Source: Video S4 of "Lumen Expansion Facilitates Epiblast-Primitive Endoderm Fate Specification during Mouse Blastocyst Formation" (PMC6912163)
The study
The authors image living and fixed mouse pre-implantation embryos around the time the fluid-filled blastocyst cavity forms, and disturb the cavity with drugs, needles or injected factors to ask how it forms and whether it matters for the cells inside.

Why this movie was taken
Atp1, a Na+/K+-ATPase, is thought to be the main driver of fluid accumulation. Here a live E3.0 embryo (about 84 h post-hCG) is filmed with Atp1 inhibited; the paper used ouabain, given for 2 h before fluid accumulation begins. It expresses Lifeact-GFP, which labels filamentous actin (shown in grey; brighter means more actin). The paper calls the round, actin-outlined structures inside cells cytoplasmic vesicles. Single panel, maximum-intensity Z-projection, Airyscan confocal, one frame every 10 s, clock printed from 0 to 140 s. Scale bar 5 µm.

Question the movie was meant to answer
How do actin-outlined vesicles behave over a couple of minutes when Atp1 is inhibited?

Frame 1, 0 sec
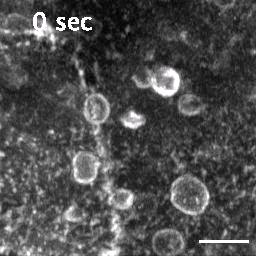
The outer cells of the pre-implantation mouse embryo are about to build the blastocyst cavity. Normally they seal their neighbours together with tight junctions and pump Na+ across their basolateral membranes through Atp1, and water follows osmotically into the spaces between cells. Cytoplasmic vesicles could be a second route, delivering fluid and membrane by fusing with the basolateral surface. With Atp1 inhibited, this movie asks whether vesicles still form, move or discharge when the pump's contribution is reduced.

At the start, the cells clearly still hold vesicles: about eight to ten actin-outlined bodies, mostly 2–4 µm across. Several lie along a broken, actin-rich line that is probably a cell–cell border, where secretion would be expected, although the projection cannot show whether any has docked or fused.

The vesicles differ in their actin. The largest have thin, even shells, one rounded vesicle has a thick, intense coat and touches a dimmer neighbour, and a small, irregular body nearby is bright with almost no lumen. In other secretory cells, actin coats assemble on large vesicles after fusion and help squeeze out their contents, so the compact body might be a vesicle late in emptying. A single frame cannot establish that; following its size and actin will test it.

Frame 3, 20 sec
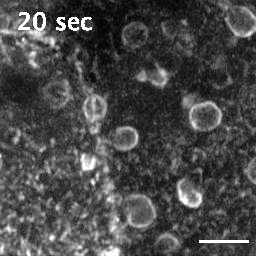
With Atp1 inhibited, the cells still turn over actin-coated vesicles within tens of seconds. Several follow one course: the thin-shelled vesicle beside the probable border crumples into a bright clump by 10 s and is about half its width by 20 s. The thick-coated one collapses by 10 s and then dims. The largest falls from about 4 to 2.5 µm, losing roughly three-quarters of its volume if spherical, as its actin concentrates at one end. The compact body fades and disappears, supporting the idea that it was late in emptying.

Actin brightening as the shell shrinks suggests a contracting coat, probably actomyosin squeezing fluid out after fusion. Lifeact shows neither fluid nor fusion, so coat compaction or retrieval of membrane remains possible.

Meanwhile, five or six new rings appear, some already 2.5–3 µm wide. Vesicles that size probably existed uncoated and recruited actin, perhaps on fusing, or moved into the imaged depth. One vesicle on the border holds its size to 10 s and shrinks only modestly by 20 s, from about 2.7 to 2.4 µm, so collapse is not synchronous.

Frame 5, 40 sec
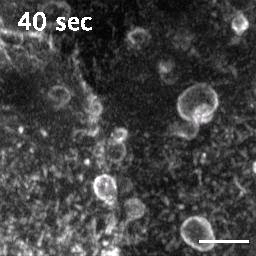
With Atp1 inhibited, the cells keep cycling vesicles through coating and collapse. Nearly every ring present at 20 sec has shrunk or vanished. One shrinks from about 3 to 1.6 µm in 20 s while its actin brightens, which, if it is roughly spherical, means losing over 80% of its volume. The border vesicle that had been shrinking slowly now collapses into the actin of the border, as expected if it emptied there. The earlier bright clump ends as a point.

Brightening is not universal: two other rings shrink while staying dim, so their coats probably disassemble as they contract.

Replacements arrive at full size. A thickly coated 2 µm vesicle beside the border and a 4 µm shell over a collapsing vesicle both become prominent within 10 s. Another, already about 3.3 µm wide when first outlined at 30 s, gains actin by 40 s with almost no change in size. This favours rapid actin recruitment onto existing vesicles, probably upon fusion, over gradual growth. The overlap could reflect vesicle-to-vesicle fusion, or just projection. Inhibiting Atp1 has not stopped this cycle, though its normal rate cannot be judged here.

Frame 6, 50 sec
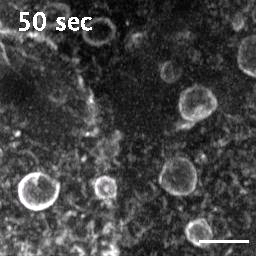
With Atp1 inhibited, the cells are still coating large vesicles with actin, and quickly: four shells about 3–4 µm wide appear where none was visible 10 s ago. The border and several older vesicles stay in place, so a wholesale focus shift is unlikely. Rapid actin assembly on existing vesicles, perhaps triggered by fusion, remains the best explanation.

One newcomer already has a thick, intense coat, but one sector carries a thin, clearly weaker layer of actin, and an actin spike points inward at its edge. The weak sector could be an unfinished coat or lie near a fusion pore; Lifeact cannot distinguish them.

Meanwhile, older vesicles contract at different rates. One shrinks from about 3.3 to 2.7 µm, roughly halving its volume if spherical, whereas the 4 µm shell shrinks only slightly and becomes angular, as uneven tension in its coat might cause. The coated vesicle beside the border shrinks slightly. Other small rings fade or crumple, and the bright compact body dims, consistent with actin disassembly after collapse.

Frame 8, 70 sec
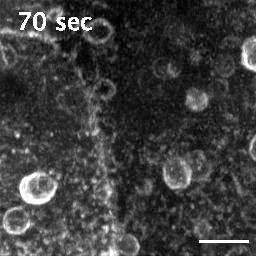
With Atp1 inhibited, the cells keep coating vesicles, and the order of events is now clearer: actin builds up first, then the vesicle shrinks. The large vesicle cut by the field edge gains a bright shell by 60 s at nearly unchanged height, then contracts and turns angular by 70 s. The thick-coated vesicle likewise holds its size to 60 s before flattening from about 4 to 3.7 × 3.2 µm, and its weakly coated sector stays weak. This delay favours actomyosin squeezing over actin merely concentrating as membrane shrinks, although Lifeact cannot show myosin.

Another vesicle contracts steadily from about 3.7 to 2.3 µm, losing roughly three-quarters of its volume if spherical. Its lumen fills with actin signal, as a crumpling coat would produce. The actin tail at its base, left by a dim neighbouring vesicle that had collapsed against it, also disappears. The vesicle beside the border and another small one dim into diffuse patches, probably as spent coats disassemble.

Several new rings appear at 2–3 µm, one touching the border. Many are faint, consistent with early coating of existing vesicles, though entry into the imaged depth remains possible.

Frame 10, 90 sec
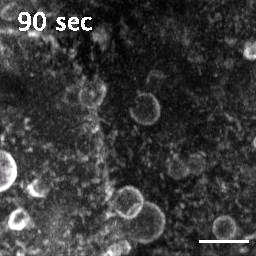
With Atp1 inhibited, the cells carry vesicles through the whole actin cycle. The thick-coated vesicle shrinks from about 3.7 µm to 2.2 µm across and ends as an actin crescent with its opposite side almost bare. The bare side is where its coat had been weak since the vesicle appeared: that sector never filled in, and it widens as the vesicle contracts. A stable asymmetry fits contraction toward an outlet better than a coat caught halfway through assembly, but one-sided disassembly could also widen it; Lifeact shows no pore.

Its neighbour thickens its coat by 80 sec with little loss of size, then contracts to about 2.1 µm, less than half its starting volume if spherical. A 4 µm newcomer likewise gains actin between 80 and 90 sec without shrinking. Both support actin recruitment before squeezing.

Older vesicles shrink and dim, consistent with coat disassembly. New shells of 2–4 µm appear, one beside the border and another with a gap in its thin coat, so vesicles continue to be coated as others collapse.

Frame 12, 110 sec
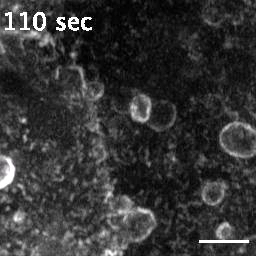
With Atp1 inhibited, the cells complete two steps of the actin cycle in view. The vesicle with a gap in its coat closes it by 100 sec, forming a bright, complete ring at nearly unchanged size (about 3 µm). By 110 sec it narrows to about 2 × 2.8 µm. Its gap was therefore probably unfinished coating rather than an outlet, and coating again precedes contraction.

Two vesicles near the opposite side of the field are barely outlined at 100 sec and clearly ringed at 110 sec. The smaller stays close to 2.2 µm, which favours actin assembling on an existing vesicle over gradual growth. Fusion may be the trigger, but Lifeact cannot show it.

Of the overlapping pair at the border, the front vesicle shrinks and ends as a diffuse patch. Its larger partner holds size until 100 sec, then turns angular and shrinks. They contract in turn, so each coat seems to run its own timetable. The previous crescent is gone, and its thick-coated neighbour compacts to a dimming clump, consistent with coat disassembly after collapse.

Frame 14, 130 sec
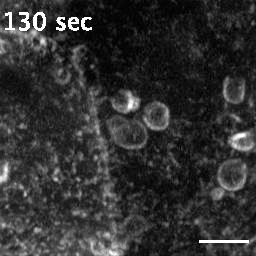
With Atp1 inhibited, the cells are still starting and finishing vesicle cycles. The faint vesicle of the touching pair gains a bright, complete coat by 120 sec at about 3 µm, then narrows to about 2.5 µm by 130 sec. Another stays about 3 µm wide as its outline goes from faint to clear. Both again favour coating before squeezing.

Contraction is fast: the vesicle at the field edge drops from about 3.5 to 3.0 to 1.8 µm in height, with actin thickening mainly on one side. The smaller vesicle below it shrinks from 2.2 to 1.3 µm as its lumen fills with actin, and the angular border vesicle collapses to a faint trace.

One newcomer stays open on one side while its walls draw together. Unlike the earlier gap that closed, this one could be an outlet, though Lifeact shows no pore. A lobed, roughly 4 µm shell appears beside the border by 130 sec, either two overlapping vesicles or a vesicle-to-vesicle fusion.

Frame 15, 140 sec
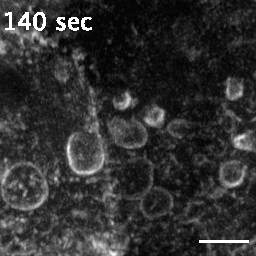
With Atp1 inhibited, the cells end the movie still coating large vesicles with actin. Five new shells appear within 10 s, two well coated and three still faint. One of the two is about 4.7 µm across, among the largest seen; actin patches dot its face, perhaps an unfinished coat in the projected cap. The other, about 3.6 × 4.3 µm, abuts the border; its coat is bright on the far side but fainter around the part where border actin meets it, as expected if it has fused there, though Lifeact shows no pore. Arrival at full size again favours actin recruitment onto existing vesicles.

Older vesicles keep contracting: the newly coated ring falls from about 2.8 to 2 µm, losing over half its volume if spherical. The open-sided vesicle narrows while staying open, which keeps an outlet plausible. In the lobed shell, the small lobe fills with actin while the large one holds its size, favouring two vesicles over one fused body.

Coating and collapse thus persist with Atp1 inhibited, but this movie alone cannot show whether their rate is normal or how much fluid they deliver.

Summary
With Atp1 inhibited, the cells kept large vesicles passing through a short actin cycle. At 0 sec they held about eight to ten, several along a probable cell–cell border. By 20 sec two had crumpled into bright clumps and the largest had lost about three-quarters of its volume, and by 40 sec nearly every ring seen at 20 sec had shrunk or gone. New shells kept appearing at 2–4 µm within 10 s, four of them by 50 sec, which favours actin assembling on existing vesicles, although some may have entered the imaged depth. The clearest examples (30–50, 50–70, 90–110 and 110–130 sec) gained actin at nearly constant size, then contracted over 10–30 s, and spent coats commonly dimmed faster than the slow bleaching of the field. Neighbours ran separate timetables. At 140 sec coating continued, including a 4.7 µm shell and a large vesicle against the border. The likely mechanism is fusion, coating and actomyosin squeezing of fluid into intercellular space, but Lifeact shows only the actin steps.

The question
The movie largely answers it. When Atp1 is inhibited, actin-outlined vesicles still appear, contract and vanish, each typically within tens of seconds, throughout the 140 s. Loss of early vesicles shows between 0 and 40 sec, coating before contraction at 50–70 and 90–110 sec, and continuing replacement at 140 sec. The untreated counterpart (Video S2) shows the same cycle: one vesicle there brightens at about 2.5 µm and then shrinks below 1 µm in the next 30 s, and another closes a gap in its coat before contracting. Vesicle turnover therefore does not seem to need full Atp1 activity, which fits a fluid route working alongside the pump. With one small region of one embryo in each movie, the comparison shows the same kind of cycle, not an equal rate or vesicle size. Nor can it show how completely the pump was blocked, or whether vesicles fuse and deliver fluid to the cavity.

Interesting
1. Coats form before vesicles shrink. This suggests active squeezing rather than actin merely concentrating on shrinking membrane. Moderately sure: several vesicles do it, but others shrink while dim. In lung secretory cells, actin coats form about 7 s after fusion and myosin II arrives at about 15 s; blocking myosin only slows contraction, because cofilin-driven actin disassembly also contributes (PMC4359923). Image a myosin II reporter with Lifeact, and test whether blocking myosin II, alone or with cofilin, slows or stalls coated vesicles.

2. Coats can be lopsided. One gap closed by 100 sec. One vesicle kept a weak sector from 50 sec that became its bare side by 90 sec, another stayed open as it narrowed (120–140 sec), and the large border vesicle is fainter where border actin meets it (140 sec). Gaps may be unfinished coats, outlets or, if these are macropinosomes, closing cups. Low confidence. Put dextran in the extracellular fluid: secreting vesicles should fill on fusion and lose dye as they collapse; macropinosomes should trap it.

3. Some of these bodies may not be vesicles that fused. In endothelial cells, fluid pressure is proposed to push in the plasma membrane as an inverse bleb, which then gains a contractile actin cortex (PMC9944300); that would also appear large and bare, coat and shrink. Many collapse away from the visible border, but the projection hides depth. Unsure. Fast volumetric imaging with a membrane marker would show whether a closed vesicle or an open pouch exists before actin arrives.

